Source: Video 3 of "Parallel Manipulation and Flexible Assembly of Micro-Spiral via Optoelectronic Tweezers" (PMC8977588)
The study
The authors work with micro-spirulina, a natural spiral-shaped organism (about 52 to 360 µm long), in deionized water inside a microfluidic chip. The chip is a 150 µm gap between a transparent ITO electrode and an ITO electrode coated with light-sensitive amorphous silicon. An AC voltage is applied across it, and a projector casts computer-drawn light patterns onto the chip, making the electric field locally non-uniform (optoelectronic tweezers).

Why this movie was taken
It appears to belong to the tests in which several light spots are used at once on more than one spiral; which test each part shows is not certain. It is seen through a microscope with a colour camera. The background is blue, spirals are dark and projected light is bright cyan; there is no fluorescent marker. The view differs between the first and last frames, so there may be several clips. Some samples in the study also contained 20 µm polystyrene beads. No clock or scale bar is visible in the frames supplied.

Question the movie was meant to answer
How, if at all, do the spirals' position and orientation change when the light spots are moved?

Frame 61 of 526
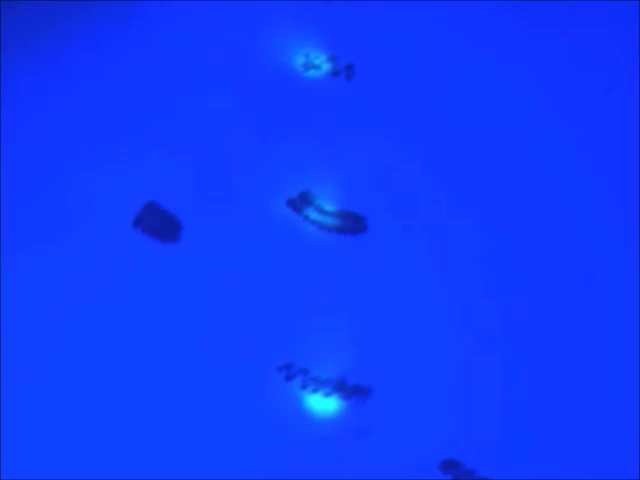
The dark bodies are spirulina trichomes: cyanobacterial filaments made of cells joined end to end and wound into a helix. They look dark probably because chlorophyll and phycobiliproteins absorb the illumination, along with scattering by the cells. Coil pitch differs between individuals: the lowest of the three lit spirals is open enough to show separate turns, while the unlit one beside the middle spiral looks like a solid barrel, either because it is tightly wound or because it is tipped or blurred.

The opening card says the spirals will be rotated in parallel about a point on the bottom electrode, so the aim is probably to carry several around a common centre. Light makes the amorphous silicon conductive, so more of the AC voltage falls across the water above a spot. Each filament's membranes and ion-rich cytoplasm should polarize in that field: more than deionized water, and the spiral is drawn to the light (positive dielectrophoresis); less, and it is pushed away. In a similar chip with deionized water, spirulina were attracted to and trapped by a light spot (PMC8000357). Gliding is a weak rival: helical Arthrospira on agar crept at about 0.02 µm per second (PMC5945045).

Three spirals now each have a spot: over one end of the upper filament, across the middle of the curved central one, and against the flank of the lower one. That overlap fits attraction, but one frame cannot separate trapping from spots simply projected there. The two unlit spirals offer a comparison for drift or self-propulsion.

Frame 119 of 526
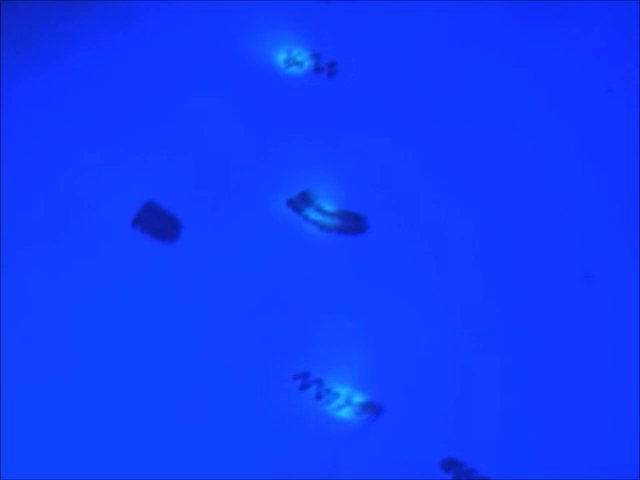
The lower filament is pulled onto its light spot and then carried by it, which points to positive dielectrophoresis: its cells probably polarize more strongly than the deionized water and are drawn to the high-field region. It first shifts sideways onto an almost stationary spot, tilting slightly more steeply, and its cells shade part of the light. Sideways movement argues against gliding, which in other filamentous cyanobacteria runs along the long axis.

Once the spot moves right, the lower filament follows, while the upper filament follows its own spot left with its unlit coils trailing. The central spiral stays with its stationary spot and the unlit spirals barely move, so bulk flow or stage drift cannot explain these opposite motions; local light-induced flow might still contribute.

Both travelling helices keep their coils and nearly their orientation, suggesting that force on the illuminated turns is transmitted through the connected cells and moves the whole trichome.

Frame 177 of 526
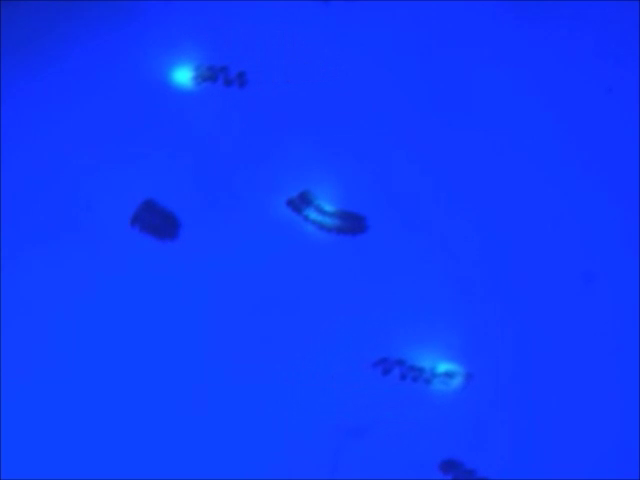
The two travelling trichomes are being towed from their leading ends, and hydrodynamic drag on the trailing coils now shows. Seen from the central filament, both are carried counterclockwise along their separate paths, each spot through about 30 degrees, as the opening card's plan implies. The upper filament keeps following its spot left but falls behind: the spot slides off the end turns, brightening as fewer cells shade it, until the front coil lies at its edge. The lower filament also lags as its spot moves right and slightly up, so the light shifts from its middle turns toward its front end.

Both helices rotate nearer to their direction of travel, the lower one swinging from a clear tilt to within about 10 degrees of horizontal. Pulling at one end while water resists the rest would produce this torque; a field-alignment torque may contribute. Motion is now mostly lengthwise, so direction alone no longer excludes gliding, but pursuit of separate spots still favours dielectrophoretic attraction. Neither helix visibly stretches, so the coils probably withstand this load.

The central filament holds position and orientation under its stationary spot, and the unlit ones barely move.

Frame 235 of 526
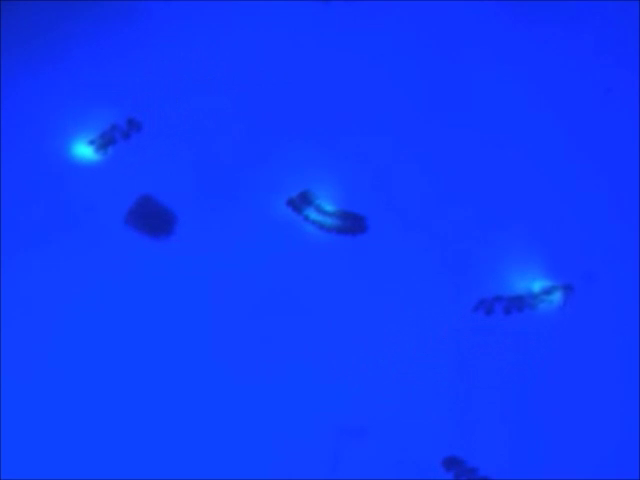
The travelling trichomes are now being steered: each turns as its spot changes course, because the pull acts near the leading coils while water drags on the rest. Their spots carry them counterclockwise by roughly another 30 degrees around the central filament, on paths that widen away from it. The upper helix stays nearly horizontal while its spot moves mainly left, then swings its front end downward as the spot's path steepens. The lower helix swings from sloping slightly down to sloping up as its spot climbs rightward. Both axes remain less steep than the paths, as towing with drag would predict; the unchanged central filament argues against a torque acting uniformly on all of them.

The upper filament no longer falls further behind, so attraction probably about balances drag at this speed. The lower one nearly slips off its spot, then regains ground until its tip projects beyond the light. Both keep their coils.

Late on, the unlit barrel-shaped spiral shifts slightly toward the approaching upper spot and helix and looks shorter and softer-edged, perhaps tipping or lifting out of focus. In a similar chip, rod-shaped Euglena stood up along the field before being drawn to light (PMC8000357), so partial tipping is plausible. Weak attraction or light-induced flow could explain the shift.

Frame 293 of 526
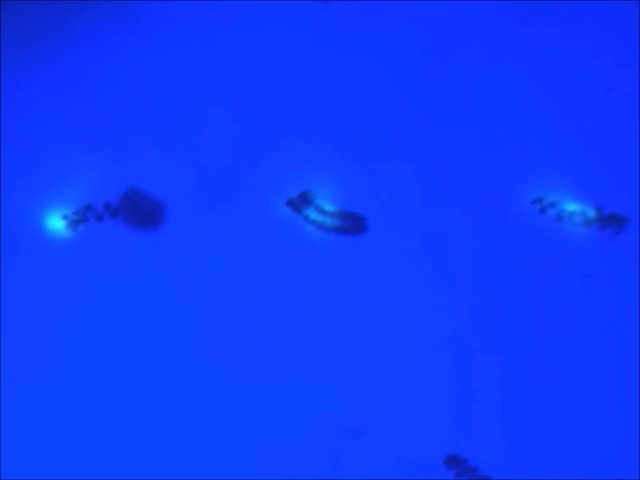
The trapped trichomes are pulled into a rough row with the stationary central one, completing about a quarter turn each around it since the start, and where each is gripped decides how it turns. The right-hand helix gains on its spot until the light lies on its middle turns; as the spot then climbs, the helix is drawn broadside, and its axis swings from rising to falling toward its far right end. That end probably lags because drag acts on turns beyond the pull. Its body therefore turns clockwise while its position goes counterclockwise, so the orbit does not carry orientation rigidly with it. Sideways travel again argues against gliding.

The left-hand helix, still held by its front turns, first steepens as its spot descends, then flattens although the path stays steep. Simple towing does not predict this. Its tail meanwhile closes on the unlit barrel-shaped spiral, appearing to touch or overlap it by the end. That spiral shifts by about a third of its length toward the helix, faster as the gap narrows and against the helix's downward motion, so it is not simply pushed. Weak attraction to the light, local flow or mutual polarization could draw them together. Adhesion cannot be judged yet.

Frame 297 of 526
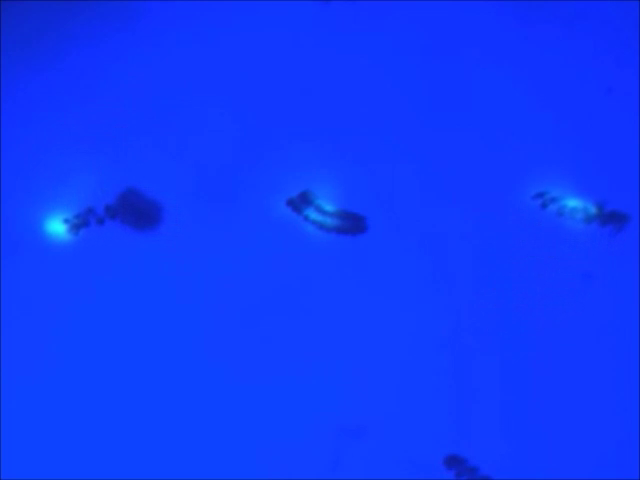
The left-hand trichome and the barrel-shaped spiral keep closing on each other, and the barrel is now doing most of the moving. It creeps steadily toward the helix and hides a little more of the tail turns. The helix's gripped front turns follow their spot slightly downward, with almost no sideways advance.

The barrel scarcely shares that descent, so it is not yet being towed as one rigid body with the helix, although a flexible or pivoting contact remains possible. Because it approaches without being pushed, some attraction is likely: weak dielectrophoresis toward the light, local flow, or mutual polarization of the two cell-filled bodies. The last needs a height difference, since in simulations like particles lying side by side across the field repel each other, and only those stacked along it chain together (PMC6190311). The barrel's blur would fit its lying at another depth, but also leaves open whether the two touch or merely overlap.

The right-hand helix rises slightly with its climbing spot, still held by its middle turns, while the central filament and the unlit one at the lower edge stay put, which argues against general drift.

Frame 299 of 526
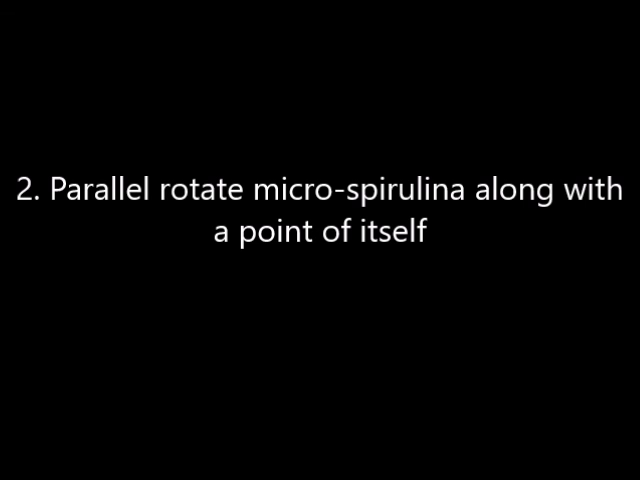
No trichome is visible now: the first test has ended on a title card, so whether the left-hand helix and the barrel-shaped spiral truly joined stays unresolved, as does whether any of them would have stayed in place once released.

The card announces that spirulina will be rotated in parallel about a point on their own body. This states the authors' aim, not yet a result. In the first test, announced as rotation about a point on the bottom electrode, two trichomes were carried about a quarter turn around the central one, and their own axes turned only as a by-product of towing. Turning a filament about itself probably needs one region of coils to stay nearly fixed while light draws another region sideways, with the connected cells transmitting the force as a torque against water drag. If attraction to the light drives the turning, the illuminated turns should follow the moving spot while the pivot stays put. Rotation without a moving spot would instead suggest field alignment, local flow or self-propulsion. Whether the same filaments return is unknown.

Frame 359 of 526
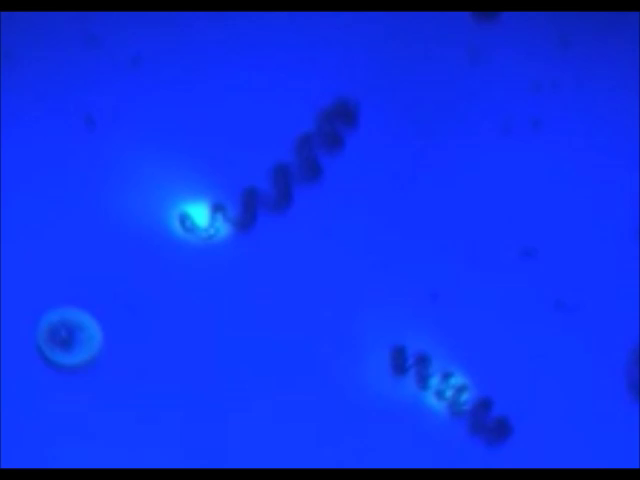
Two trichomes are now under light, each illuminated over only part of its helix. A single view after the title card cannot show whether either has turned yet. The longer, more open helix has its spot over the turns at one end, so most of its coils form a long unlit arm. The shorter helix is lit near its middle, leaving unlit arms on both sides.

If attraction acts as it did in the first test, pulling the longer helix sideways by its lit end should make its free arm lag in the water. The shorter one, gripped near its centre, should feel less turning torque from drag. Which region serves as the pivot remains to be seen.

The longer helix's lit turns look sharper than its far coils, so the filament probably slopes through the chamber's depth. Attraction toward the photoconductive electrode could hold the lit end down, but the filament might simply have settled at an angle.

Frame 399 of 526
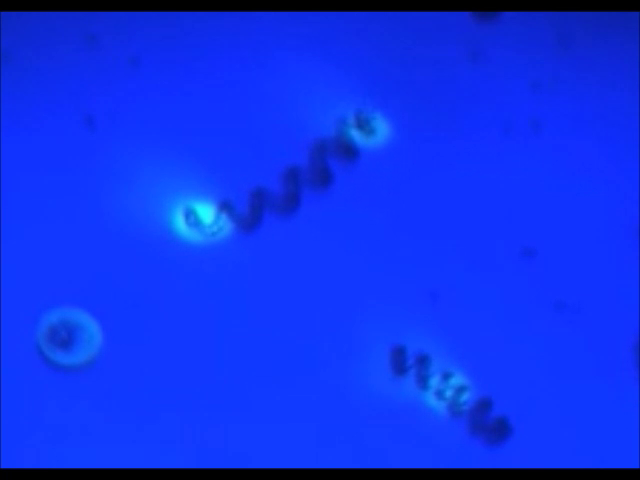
The longer trichome is now held at two places, and it begins to turn about its original lit end, as attraction to light would predict. The lit end turns out to be the pivot and the free arm is what is pulled. The free arm stays still while a second spot approaches, even when the light lies just beyond its tip, so the attraction is probably short-ranged and self-propulsion is negligible here. As the light reaches the outermost turns, they jump a small fraction of a coil spacing toward it within about three frames, against the spot's own inward travel, and the middle coils follow less. A light that pushed or swept the filament along would move them the other way. After the spot moves onto the end coils and then back outward and downward, those coils follow slightly behind it, and the helix swings a few degrees toward horizontal.

The newly lit turns look sharper and the span between the ends grows slightly. Attraction has probably drawn the raised end down toward the photoconductive electrode, although slight opening of the coils is possible and the light itself adds contrast.

The shorter trichome keeps its position and orientation under its stationary spot, so parallel rotation is not yet shown.

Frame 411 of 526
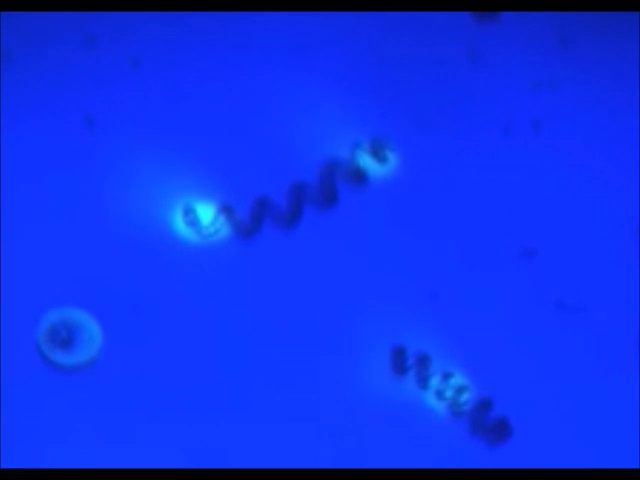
The longer trichome is turning clockwise about its held end like a lever. Its far end follows the moving spot through roughly another ten degrees, while the turns under the stationary spot stay where they were. The unlit coils between them sweep further the farther they lie from the pivot, and the end-to-end distance barely changes. The connected cells therefore pass the pull along the helix, and the chain is stiff enough to transmit torque without clear stretching or added bending.

The outermost coil stays toward the trailing edge of the moving spot but is not lost, so attraction probably keeps pace with water drag, helped by the long lever arm. The unchanged span also suggests that the earlier lengthening, probably from the raised end being drawn down, has finished. Because the end swings only with its spot, spontaneous rotation or a general field-alignment torque is less likely.

The shorter trichome still holds its position and angle under its fixed spot, so only one helix is being turned so far.

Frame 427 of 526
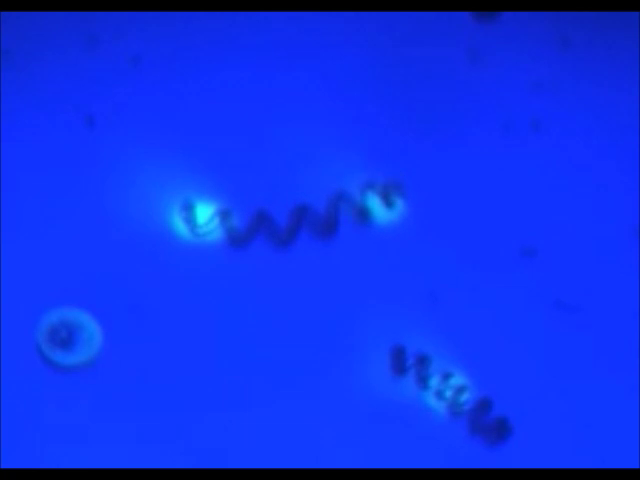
The longer trichome keeps turning clockwise about its held end, by roughly another 15 degrees, and is now nearly horizontal. Its far coils follow the moving spot in a catch-up pattern: late in the interval the light moves ahead, leaving the outermost turns dark along its trailing edge, and they then close much of that gap while the spot hardly moves. Coils advancing toward a nearly stationary light are what dielectrophoretic attraction predicts; the delay probably reflects water drag on the arm, though local flow toward the light could contribute.

The unlit turns between the two lit regions keep bowing slightly toward the direction of rotation. Drag alone should make the middle trail, so this bend is probably built into the filament's shape rather than caused by the load. The end-to-end distance remains nearly constant, so the helix still turns without obvious stretching.

The shorter trichome has not moved or turned under its fixed spot, so parallel rotation remains unshown.

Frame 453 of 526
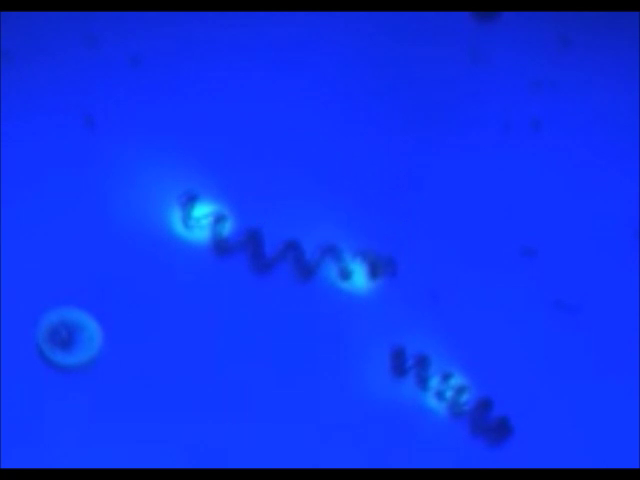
The longer trichome swings clockwise by roughly another 20 degrees, passing horizontal so that its far end now points toward the shorter one. Its pivot lies within the fixed lit turns: the short end stub rises slightly while the adjoining coils descend, as on a lever.

The moving spot first slides inward along the helix, leaving the outermost coils unlit. These coils do not follow it inward, so the cell chain probably resists compression along its length. The spot then pulls ahead sideways, with the coils along its trailing edge, and they soon draw back over it while it barely advances. This second catch-up strengthens the case for attraction to the light. The overhanging tip stays slightly behind, probably through water drag, although built-in curvature could contribute. It still turns with the arm, so it is carried by its neighbouring cells rather than needing direct light.

The shorter trichome remains fixed, so only one helix has been rotated.

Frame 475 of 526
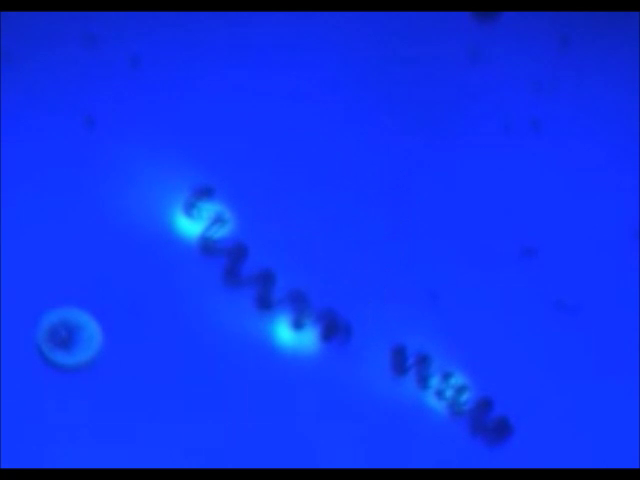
The longer trichome swings clockwise by roughly another 20-25 degrees about its held end and now lies nearly parallel to the shorter one. Its lit coils follow in steps: they draw over the spot, fall to its trailing edge when the light moves ahead, close the gap again, and are lagging once more at the end. The repeated recovery suggests that attraction still exceeds water drag whenever the light slows. On the other side of the pivot, the short end stub moves the opposite way to the arm, so the fixed light probably acts as a hinge that restrains position but allows turning.

The bow in the arm hardly changes although pull and drag vary with each step, which supports a built-in curve.

The free tip comes closer to the shorter trichome, yet that one neither shifts nor turns. Any mutual attraction is therefore too weak at this distance to overcome its trap or surface contact. Parallel rotation is still not shown.

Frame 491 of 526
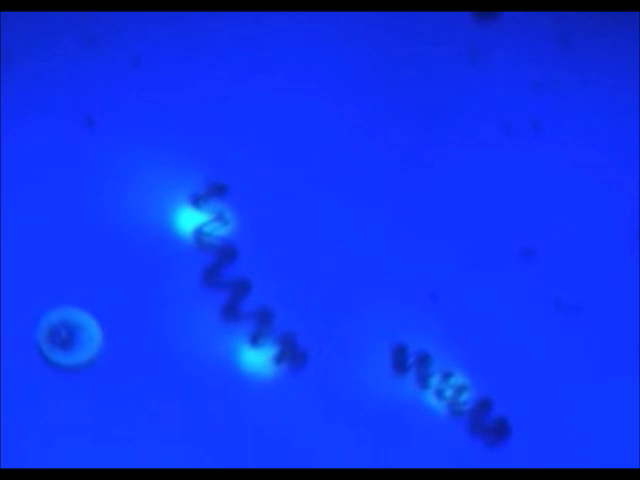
The longer trichome swings clockwise by roughly another 15 degrees about its held end, so it is no longer parallel to the shorter one. This is the largest gap yet from which it recovers: the moving spot runs ahead until the lit coils barely touch its trailing edge, then pauses while they close in. The arm sweeps slower when the gap is widest and somewhat faster as it narrows. That fits dielectrophoretic attraction, which depends on how steeply the field changes and should weaken away from the light's edge, with water drag setting the lag.

Around the hinge, the short stub swings opposite to the arm and uncovers part of the fixed spot. The trap therefore probably holds a short run of coils loosely, rather than pinning one point. The arm stays bowed toward the rotation, and its unlit tip is still carried by neighbouring cells.

The shorter trichome keeps its place and angle even as the tip moves away, so parallel rotation remains unshown.

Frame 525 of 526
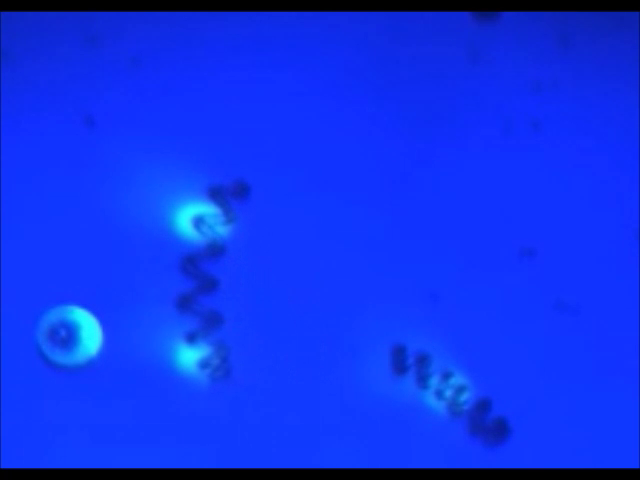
The longer trichome finishes as it has turned throughout, as a light-driven lever: it swings clockwise by roughly another 20-25 degrees about its held end, until its arm is almost upright, pointing away from the hinge. Its outer coils again draw over the moving spot, drop to its trailing edge when the light steps ahead, then partly recover. Midway the light rests, the coils catch up and the arm almost stops; it moves again as soon as the spot steps on, as attraction working against water drag predicts.

The short stub swings opposite to the arm and also lengthens, while the arm's reach from the hinge shortens by about a tenth. The whole trichome keeps roughly its end-to-end length, so it has probably slid lengthwise through the fixed light by a fraction of a coil spacing, although rolling could contribute. That trap therefore restrains position loosely and angle hardly at all. The coils and forward bow persist, supporting a built-in curve in a chain of cells stiff enough to carry torque.

In total this helix has turned by about 120 degrees in small, spot-led steps, which makes self-propulsion an unlikely driver. The shorter trichome stays fixed to the end, so this second test shows one helix steered while another is held, not the announced parallel rotation. Local flow remains a possible contributor.

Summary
Spirulina trichomes are chains of cells wound into stiff helices. Their membranes and ion-rich cytoplasm probably polarize more than deionized water, so they are drawn to the strong field above light (positive dielectrophoresis); spirulina were also attracted to a light spot in a similar chip (PMC8000357). Water drag resists movement, and the connected cells transmit the pull to unlit coils.

Times are frame numbers, as no clock is shown. An opening card announces parallel rotation about a point on the bottom electrode. In frames 61–297, two trichomes are towed by separate spots, each about 90 degrees counterclockwise around a central one that stays under its fixed spot, until the three form a rough row. The towed helices turn according to where they are gripped, and an unlit barrel-shaped spiral creeps toward one of them.

A second card (frame 299) announces rotation about a point on the spiral itself. From frame 359, one spot holds a long trichome near one end. A second spot captures its far coils, which jump toward it at frames 373–376, and swings them clockwise by about 120 degrees by frame 525, the coils repeatedly lagging and catching up. A shorter trichome stays under its fixed spot.

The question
The lit spirals follow moving light. Two are moved around a centre at once (frames 61 to 293). Their orientation is not carried rigidly with that orbit: it changes as a by-product of towing, and the right-hand helix even turns against it at the end. Orientation is steered deliberately when one region is held and another moved (frames 359, 453 and 525). Spirals under fixed spots keep their place and angle.

The movie answers clearly that moving light steers position and orientation, but only partly how. Sideways pulling, separate paths, the jump toward an arriving spot, and the arm's near-stop when the light rests (frames 504–508) favour dielectrophoretic attraction over gliding or drift. Local flow is not excluded, since no voltage-off control appears. Parallel movement around a centre is shown; in the second test only one spiral turns about itself.

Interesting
The unlit barrel-shaped spiral approaches the passing helix (frames 235–297) without being pushed, and faster as the gap narrows. Weak attraction to the light or flow could do this. Mutual polarization is less obvious, because like particles side by side across the field should repel and attract only when stacked along it (PMC6190311); the barrel's blur would allow a height difference. I am unsure which acts. Beads tracked nearby, and pairs refocused through depth at different voltages, would separate these.

The long helix keeps its coils and its forward bow under load. Helical Arthrospira are far stiffer in bending than straight ones because of the coil's radius, not stiffer cells (PMC5945045), so the helix itself probably makes this lever; I am less confident of the curve's origin. Imaging it with the field off, and repeating the turn with a straight trichome, would test this.

The fixed light does not hold the same cells throughout: by frame 525 more end coils protrude past the hinge than at frames 359 or 453, while the arm beyond it is shorter. The trichome has probably slid lengthwise through a loose trap, although rolling or tilting could contribute. Marking individual turns and refocusing through the chamber's depth would decide.

